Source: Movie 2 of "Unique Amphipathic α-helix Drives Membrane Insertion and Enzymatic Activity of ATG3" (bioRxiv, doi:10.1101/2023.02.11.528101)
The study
The authors ask what the N-terminal amphipathic helix of ATG3 does in autophagy. ATG3 is the E2-like enzyme that attaches LC3 to the lipid phosphatidylethanolamine. They put normal or altered ATG3 back into mouse embryonic fibroblasts (MEFs) lacking ATG3.

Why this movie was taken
It belongs to the live imaging of ATG3 during starvation. The cells are ATG3-knockout MEFs stably expressing human wild-type ATG3 with GFP inserted in its middle (ATG3-inGFP) and Halo-tagged ATG5, a marker used for autophagic membranes, seen with SaraFluor 650T ligand. They also express mRuby3-LC3, which the caption does not list. Three stacked panels show a small cropped area: red on top, green in the middle, merge at the bottom. The panels are unlabelled; green is presumably ATG3-inGFP and red Halo-ATG5. DeltaVision widefield microscope, deconvolved images, one frame every 30 s, 41 frames. No clock or scale bar is visible. Movie 1 has the same caption, so the number rests on the supplied caption and file order.

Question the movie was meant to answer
How is ATG3 distributed over time, relative to ATG5, in a starved cell?

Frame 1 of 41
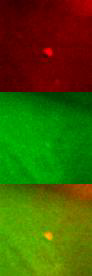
The starved fibroblast is building autophagosomes, double-membrane sacs that enclose cytoplasm for recycling. In other work, the ATG12–ATG5–ATG16L1 complex gathers on the growing precursor membrane, the phagophore, and acts like an E3 ligase. ATG3, carrying activated LC3, meets it there and transfers LC3 to phosphatidylethanolamine. ATG5 mostly leaves before closure (PMC12042476), so an ATG5 spot usually marks a site under construction. ATG3 must touch the membrane to work, and its N-terminal amphipathic helix is thought to insert into loosely packed, curved lipid. Because these cells lack their own ATG3, ATG3-inGFP is their only supply; the movie asks whether it visibly gathers where ATG5 does, and for how long.

At the start, one strong assembly site is already present: Halo-ATG5 (presumed from the panel order) is concentrated in a single compact spot above a weak cytosolic background. A second ATG5 spot nearby is barely above that background. ATG3-inGFP is spread through the cytoplasm, with only a faint enrichment at the strong site. The overlap in the merge comes mainly from strong ATG5 over diffuse ATG3, so it is weak evidence for recruitment. Probably the site is early, or ATG3 visits only briefly, leaving most of its pool soluble; one frame cannot separate these.

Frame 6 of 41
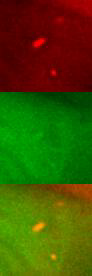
The cell is enlarging one autophagosome assembly site and loading ATG5 onto a second. Over 2.5 minutes the first ATG5 spot becomes a short rod that swings through different angles between frames. This probably reflects a growing phagophore, perhaps a disc or shallow cup seen partly edge-on and turning in the cytoplasm; turning alone could exaggerate the lengthening.

The second site gains ATG5 steadily over about the first 1.5 to 2 minutes, as expected if ATG12–ATG5–ATG16L1 is accumulating on a young precursor, though movement into focus could contribute. A third site is seen from about 1 minute, but its signal fluctuates too much to call growth.

ATG3-inGFP forms a distinct spot on the first site at 1 and again at 2 minutes, with a weaker patch there in the frames between and after. Only a small share of the ATG3 pool is involved, but its place on the ATG5 rod strengthens the case for recruitment. The dips may be real exchange or focus. The newer sites show no clear ATG3 enrichment, perhaps because they hold too little to exceed the large soluble pool.

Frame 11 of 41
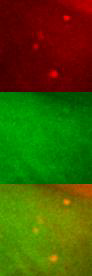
The cell now appears to be finishing, or at least dismantling the machinery on, its oldest assembly site while building up two younger ones. The first site keeps its rod shape for about a minute, then shortens and loses most of its Halo-ATG5 over the next 1.5 minutes, ending as two weak spots. Bleaching cannot explain this, because the neighbouring sites hold or gain signal. ATG5 release as the phagophore nears closure would fit, with the two spots perhaps being remnants on its rim; a turn to face-on or drift out of focus remains possible, and closure itself is not visible.

The second site stays strong and becomes slightly broader. The third sharpens into a compact, brighter spot, so its gain now looks like real ATG5 recruitment.

ATG3-inGFP on the first site weakens to a faint patch by 3.5 minutes and is lost in the soluble pool by 4 minutes, when most of the ATG5 is still there. ATG3 may therefore leave first, although its signal is weak and the brightest ATG5 is clipped in the display. Faint ATG3 spots appear at the second site partway through and at the third near the end, which suggests that enrichment follows active ATG5 sites.

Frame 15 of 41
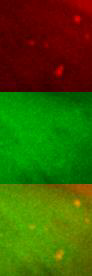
The second assembly site now seems to be at the stage the first passed through earlier: its ATG5-bearing membrane is probably extending. Over these 2 minutes its Halo-ATG5 changes from a round spot to a slanted short rod, looks compact again, then lengthens in a new direction. A phagophore cup tumbling between edge-on and other views would explain this, though two adjoining ATG5 patches could look the same. The third site stays compact and strong, so it keeps its ATG5 without visibly extending.

The first site's remnants nearly vanish, then two weak spots reappear nearby. Focus therefore affects their brightness, and they may not be the same structures, but the lack of any strong recovery still favours ATG5 loss. Another weak ATG5 spot appears in the last two frames, too briefly to call a new site.

ATG3-inGFP shows at most a faint patch at the second site as it lengthens, consistent with a small, perhaps rapidly exchanging, membrane-bound fraction.

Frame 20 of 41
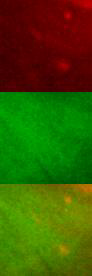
The second and third assembly sites keep their ATG5 through most of these 2.5 minutes, so both phagophores are probably still under construction. The second site does not keep lengthening: its slanted Halo-ATG5 rod blurs, returns as a bright compact spot a minute after the last note, then broadens sideways. The earlier reading of extension is therefore weakened, and a turning cup of fairly steady size fits better.

Both sites dim in the last frame, the second most and with blurring. ATG5 release may be starting, but the second site blurred and recovered earlier in this interval, so a focus shift is at least as likely.

Near the first site, a weak pair of ATG5 spots shifts together, then fades. They could be remnants on one rim or two small separate sites. The weak spot near the third site did not become a stable site.

ATG3-inGFP forms a faint patch on the second site, clearest while ATG5 is bright there and lost as it blurs. This supports weak co-recruitment, though focus would affect both signals.

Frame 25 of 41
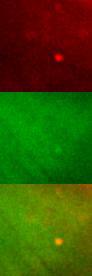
The second assembly site still holds its ATG5, so the dimming in the last note was mostly focus rather than the start of release. Its Halo-ATG5 is blurred for the first 30 s, brightens sharply, dips, and ends as a compact, intense spot. Jumps this fast point to a membrane moving through focus or turning. The compact end shape could be a cup seen from another angle or a shrinking ATG5-bearing area, but it gives no sign of further extension. The site also begins to move steadily, covering about a tenth of the field.

The third site, about 11 minutes after it was first seen, fades over the last 1.5 minutes to a faint smear near the edge of the field. ATG5 may be leaving as that phagophore nears completion, but a drift to another depth would look similar. The weak spots near the first site also become diffuse.

ATG3-inGFP forms a clear small spot on the second site at 11 minutes and again at 12, about as distinct as the early spots on the first site. This strengthens the case for real co-recruitment. It is not evident when ATG5 first re-brightens, so ATG3 occupancy may fluctuate, although the signal is close to its detection limit.

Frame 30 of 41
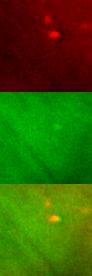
The second assembly site is now travelling through the cytoplasm with its conjugation machinery still aboard. Over 2.5 minutes its strong Halo-ATG5 spot advances about a quarter of the field, with sideways jitter and one brief setback. A dark strip in the cytoplasm stays roughly in place, so this is not simply cell drift. The phagophore is probably carried by the moving ER it forms on, or pulled along microtubules; neither is visible here.

ATG3-inGFP keeps a small spot at this site in every frame and follows it along its path. Co-movement is the best evidence so far for genuine recruitment, and weakens the earlier suggestion that occupancy fluctuates. The site has held ATG5 for about 14 minutes, without clear release. Its final broadening could be turning, as before.

A second ATG5 spot brightens ahead of it within a minute and persists, with a hint of ATG3 at 13.5 minutes. It could be the faded third site returning to focus or a new site.

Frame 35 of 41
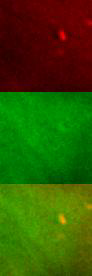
The second assembly site has slowed almost to a stop and still holds its ATG5, 17 minutes into the movie. It advances less than a tenth of the field, well short of its previous run, so whatever carried it has probably let go or paused. Its Halo-ATG5 compacts, tilts, then lengthens, and swings to nearly upright within the last 30 s. Reorientation that fast fits a tumbling cup better than growth, and the narrower final rod is too recent to call ATG5 release.

ATG3-inGFP keeps a clear spot on this site in every frame, drawn out along the ATG5 rod at 16.5 minutes. It weakens only in the last 30 s, when ATG5 also drops a little. The enzyme therefore stays on the parked site as it did during the run; there is no sign that it is leaving ahead of ATG5, and a turn or focus change could dim both.

The neighbouring ATG5 spot fades within about a minute, so its earlier persistence was short-lived. A weak ATG5 spot appears beside the second site late on, perhaps a fragment or a separate site, while another strengthens modestly at the edge of the field.

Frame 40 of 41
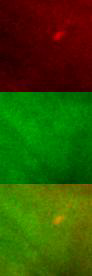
The second assembly site may be starting to lose its conjugation machinery after about 19 minutes, but it has not finished. It stays parked, moving by little more than its own length. Halo-ATG5 is compact and bright for the first minute, then spreads and looks dimmer over the next minute, and partly re-concentrates into a slanted rod at the end. At 18.5 minutes its total signal is almost unchanged, and it later falls by only about a fifth, so a turn or focus shift explains much of the dimming. Having outlasted the first site by many minutes, this phagophore is probably slow or stalled.

ATG3-inGFP keeps a spot here at 17.5 and 18 minutes and, more weakly, at 18.5. It then fades as ATG5 dims and is barely distinguishable in the last minute, even when ATG5 partly recovers. ATG3 may be dropping out now, or may have sunk below the soluble background. A broader ATG3 patch without ATG5 appears elsewhere for about 1.5 minutes, so uneven ATG3 signal alone does not mark an assembly site.

The weak ATG5 spot beside this site flickers out, and the one at the field's edge disappears early.

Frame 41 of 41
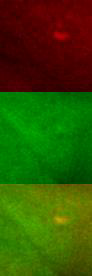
The second assembly site ends the movie still carrying ATG5, at 20 minutes, so its phagophore has not visibly completed. In the last 30 s its Halo-ATG5 rod swings from slanted to nearly level across the field, becoming slightly longer and dimmer while staying in place. A cup turning on its anchor explains this more easily than growth, and the modest dimming is within its earlier flicker, so it does not establish ATG5 release.

ATG3-inGFP shows a spot here again, about as distinct as at 17.5 to 18 minutes, near the brighter part of the ATG5 rod. It weakens the last note's suggestion that ATG3 was dropping out, though a single frame cannot settle it.

Overall, most ATG3 stays diffuse, while a small fraction repeatedly joins and travels with an ATG5-bearing site. This probably reflects brief, weak membrane binding by the enzyme, but exchange was not measured, and neither LC3 lipidation nor closure is shown.

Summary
In starved cells, autophagosomes grow from phagophores. In other work, the ATG12–ATG5–ATG16L1 complex gathers there and ATG3 transfers LC3 to phosphatidylethanolamine. Assuming the upper panel is Halo-ATG5, this fibroblast built several such sites asynchronously.
- First site: it was present at 0 min, became rod-shaped by 2.5 min and lost most of its ATG5 between about 3.5 and 5 min, as expected near completion, although turning or defocus could contribute.
- Second site: it was barely visible at 0 min, gained ATG5 over about 2 min and still held it at 20 min. It began moving steadily at about 10.5 min, ran fastest from 12 to 14.5 min, then nearly stopped. Its ATG5 repeatedly switched between spot and rod, probably a turning cup.
- Third site: it appeared at about 1 min and faded between 10.5 and 12 min.

ATG3-inGFP stayed mostly diffuse. A small fraction repeatedly gathered at ATG5 sites, probably through weak or brief membrane binding. LC3 lipidation and closure were not shown.

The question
The movie answers this partly. Most ATG3-inGFP is spread through the cytoplasm throughout, while a weak spot, typically about a tenth above the local signal, appears at ATG5 sites. It is distinct on the first site at 1 and 2 min (frames 3 and 5). On the second site it is clear at 11 and 12 min (frames 23 and 25), then present in every frame from 12.5 to 18 min (frames 26–37), through the run and the stop, and again at 20 min. At the third site it is marginal. In the merge, overlap is dominated by strong ATG5, so the ATG3 panel must be judged alone. Recruitment is not uniform: the companion wild-type movie (Movie 1) shows almost no ATG3 excess at its ATG5 spots. The helix-deleted movie (Movie 3) shows a faint excess at bright ATG5 spots, although its authors report no correlation over more than 100 spots. Binding of ATG3 to ATG12 (PMC10952647) or signal spill could contribute, so these crops alone cannot show that the helix causes the weak spots.

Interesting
1. Unequal site lifetimes. The first site lost most of its ATG5 by 5 min, whereas the second kept it for 20. The second phagophore could be stalled, or successive sites could form in one place. Confidence is moderate in the persistence, low in the cause. Test: volumetric tracking of many sites with a closure assay.

2. A run followed by a stop. The second site advanced about a quarter of the field in 2.5 min, then parked. Transport on microtubules, movement with ER, or release from a tether could explain this. Confidence is high in the movement, low in the mechanism. Test: image ER and microtubules together, then add nocodazole.

3. ATG3 follows ATG5, but may leave first. On the second site the two signals rose and fell together, which shared focus changes could partly cause. On the first site ATG3 was gone by 4 min while most ATG5 remained. A weakly bound enzyme released before its E3 complex would fit, but this is one site and the brightest ATG5 is clipped. Confidence is low. Test: FRAP or single-molecule imaging of ATG3 at many ATG5 sites, comparing wild-type and helix mutants.

